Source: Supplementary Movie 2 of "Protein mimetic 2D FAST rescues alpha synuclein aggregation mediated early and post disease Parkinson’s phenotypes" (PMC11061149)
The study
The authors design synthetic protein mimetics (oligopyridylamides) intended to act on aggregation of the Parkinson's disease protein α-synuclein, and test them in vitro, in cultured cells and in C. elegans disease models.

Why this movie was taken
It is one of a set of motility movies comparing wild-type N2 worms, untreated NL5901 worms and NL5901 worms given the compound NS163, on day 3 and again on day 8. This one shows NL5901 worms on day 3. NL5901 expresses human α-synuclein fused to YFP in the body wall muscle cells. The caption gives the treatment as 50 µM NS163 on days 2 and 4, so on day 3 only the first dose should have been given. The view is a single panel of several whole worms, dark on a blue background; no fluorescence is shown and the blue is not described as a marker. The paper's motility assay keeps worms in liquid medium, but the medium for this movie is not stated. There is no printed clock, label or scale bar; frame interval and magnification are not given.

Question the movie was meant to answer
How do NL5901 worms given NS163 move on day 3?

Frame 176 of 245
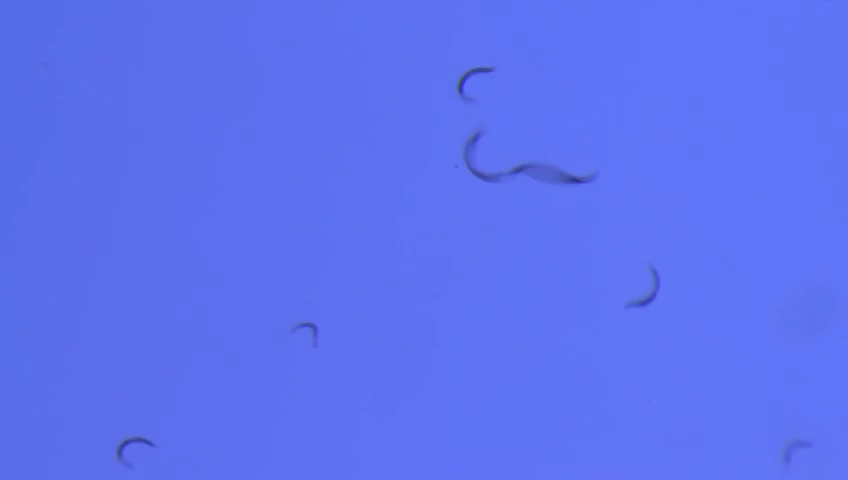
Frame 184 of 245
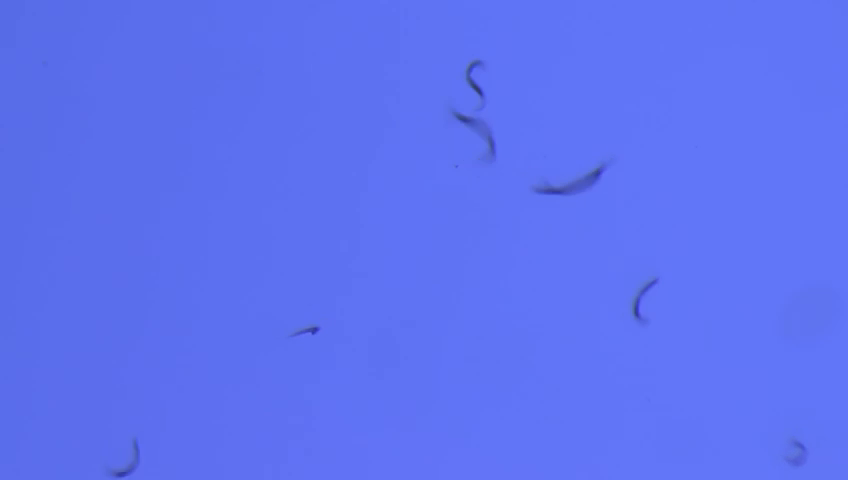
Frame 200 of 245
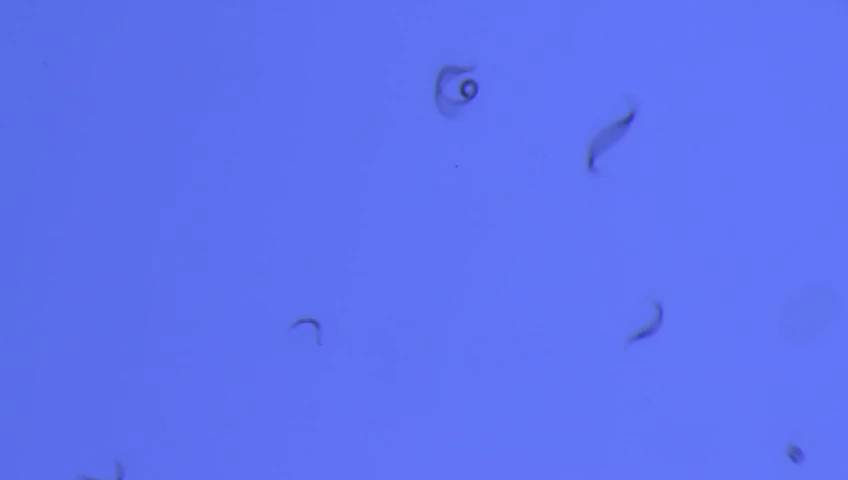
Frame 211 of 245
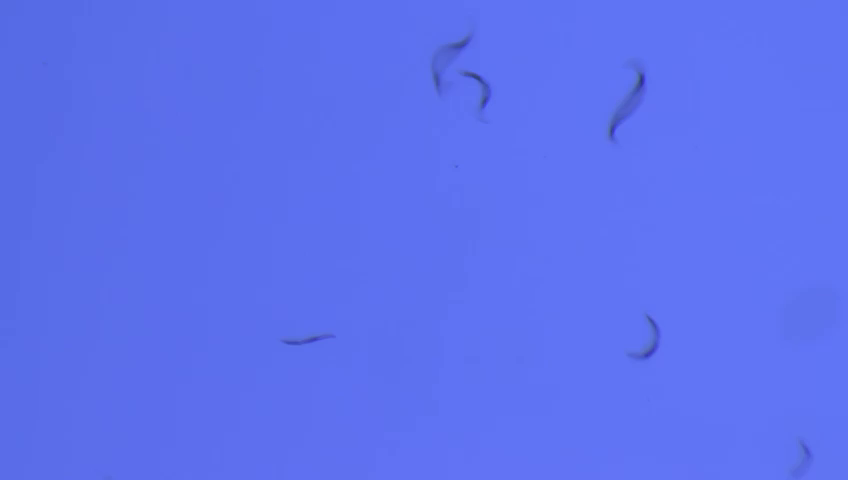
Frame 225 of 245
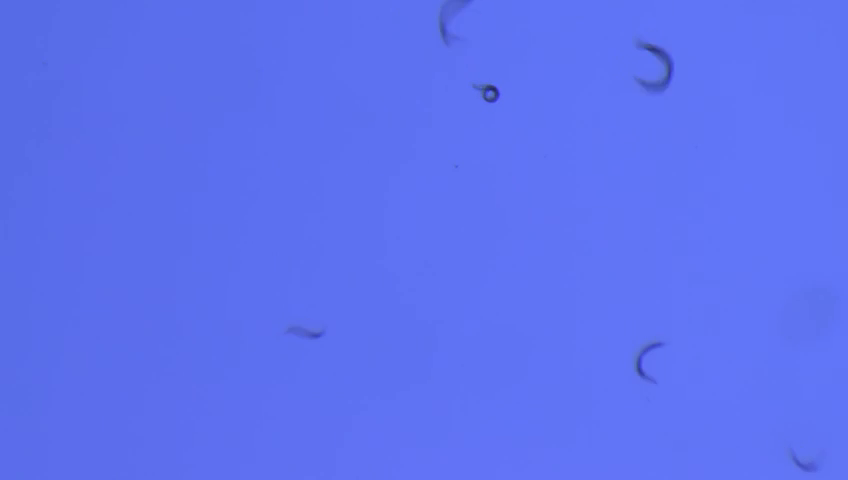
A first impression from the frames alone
A possible sixth coiler, with the longest compact hold in the movie. Seen: the worm goes from a hook (182) to a small ring (184), then appears as a compact dark spot in all sampled frames from 189 to 203, and is an open arc by 210. It is curled again near 217. My notes called this tilt, but a ring shrinking to a spot is the same order seen when the upper worm winds its coil. The spot also stays similar in frames that should fall at different stroke phases. Inference: this may be a real coil of very roughly 20 frames, longer than the twelve-frame maximum in my summary. A body viewed end-on remains a real alternative, because this worm is blurred and was often foreshortened before.

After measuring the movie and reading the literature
A swimming worm briefly holds a tight coil
One blurred worm at the edge of the view most likely winds into a tight coil and holds still for about two and a half swimming strokes, but untreated disease-model worms and a normal worm in the companion movies coil too, and such curling is a long-described part of worm swimming.

First, what could not be shown. The crossing ends of the body are never resolved, so the number of turns is unknown, and the core of the hold is identified as a coil by continuity rather than by a clear hole. No frame rate is given, and one event in one worm cannot test cause.

The worm at the lower right edge closes from a hook into a ring between frames 180 and 185. The ring tightens, with two dark bars and a pale centre until about 190, remains a compact oval to 204, and opens through 205-207. Its length is at or below 27 pixels in all 21 frames from 185 to 205 and in none of the 90 frames 90-179.

The main doubt was a bending body seen end-on. That should lengthen and shorten once per stroke, about 8 frames here. Instead length stays at 24-25 pixels from 187 to 205, and image change is 0.49 in 191-204 against 3.54 around it. Other worms move in the same frames and no duplicates were flagged, so the video is not frozen. Total darkness is conserved, which fits a packed body but also any still, compact posture.

One measurement weakened my first account. The pale-centre dip at 191-204 (16-22) is matched by 24 of 90 ordinary frames, because open hooks are concave. The strong dip at 185-189 in an outline already 25-26 pixels long has no match among those 90 frames, and the same worm makes a clearer ring at 215-221. I put a real coil at 0.90; a motionless tilt or fold after the ring is the main remainder.

The first reader was thus probably right: a further coiler, held about 21 frames, longer than the 12- and 13-frame runs checked in this movie. Touching worms broke some tracks, so 'longest' covers separable worms only.

The drug is not implicated. Held coils appear in 3 of 5 other movies: untreated NL5901 day 3 (about 45-58 and 125-139 in one worm; a compact run about 32-65 in another), wild type day 3 (about 20-28) and NS163 day 8.

The paper scores averaged beam crossings; Fig. 6 and Supplementary Figs 22-25 plot no posture. CeleST already defines Curling as swimming worms that stop and curl into an O or 6. What is left as new is one instance in this strain and treatment: ordinary behaviour, correctly spotted, low score.

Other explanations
1) Bending body seen end-on: predicts length change once per stroke; none in 187-205 (24-25 px). The refuting result named by the first reader was looked for and not found. 0.02. 2) A motionless worm that tilts or folds after making the ring at 184-190: not excluded by stillness, darkness or the weak dip at 191-204; the smooth shrinkage disfavours it. 0.08. Pauses in liquid are a known behaviour. 3) Frozen or repeated frames: other worms move in the same frames, no duplicates flagged; codec hold may exaggerate the stillness of a quiet worm. Below 0.01. 4) Cause: coil promoted by NS163. No matched replicate; untreated NL5901 and N2 also coil. 0.03 as a cause of this coil.

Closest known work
PMC4102393 (CeleST, opened at keywords) is nearest: swimming C. elegans 'can sometimes stop and curl up' into an O or 6; scored as Curling, rising with age in wild type. Same: stop, curl, hold, in liquid. Differs: not NL5901 or NS163. PMC7884385 (opened at keywords): coiled and curled worms in M9 as a defect of bcat-1 RNAi at day 8; also intermittent inactivity in liquid. PMC8588601 (opened at keywords): coiler score by circularity, alpha-synuclein in dopaminergic neurons, not muscle. PMC8243224 (opened at keywords): NL5901 thrashing rate; no coil passage returned. PMC2834598 (opened, abstract passages returned): swimming and quiescence in liquid. Left as new: only this strain-and-drug instance, one event.

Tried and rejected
Tests that could not be run: second focal plane or side view (number of turns), time in seconds (no frame rate), treatment effect (no matched replicates). Pale-centre test as sole proof: rejected, 24 of 90 ordinary frames pass it. Stroke modulation: none (9, 11). Duplicates: none flagged (10). NS163 specificity: rejected by coils in untreated NL5901 and N2 (14, 22). Automatic compact runs (14) are inflated by touching worms, edge exits and particles, so only runs checked by eye are cited. Automatic stroke periods (29) often sit near the search limit (5 frames) and were not used to compare movies. The 'bg' box of a check (2.13) probably contained a swimming worm and was discarded.

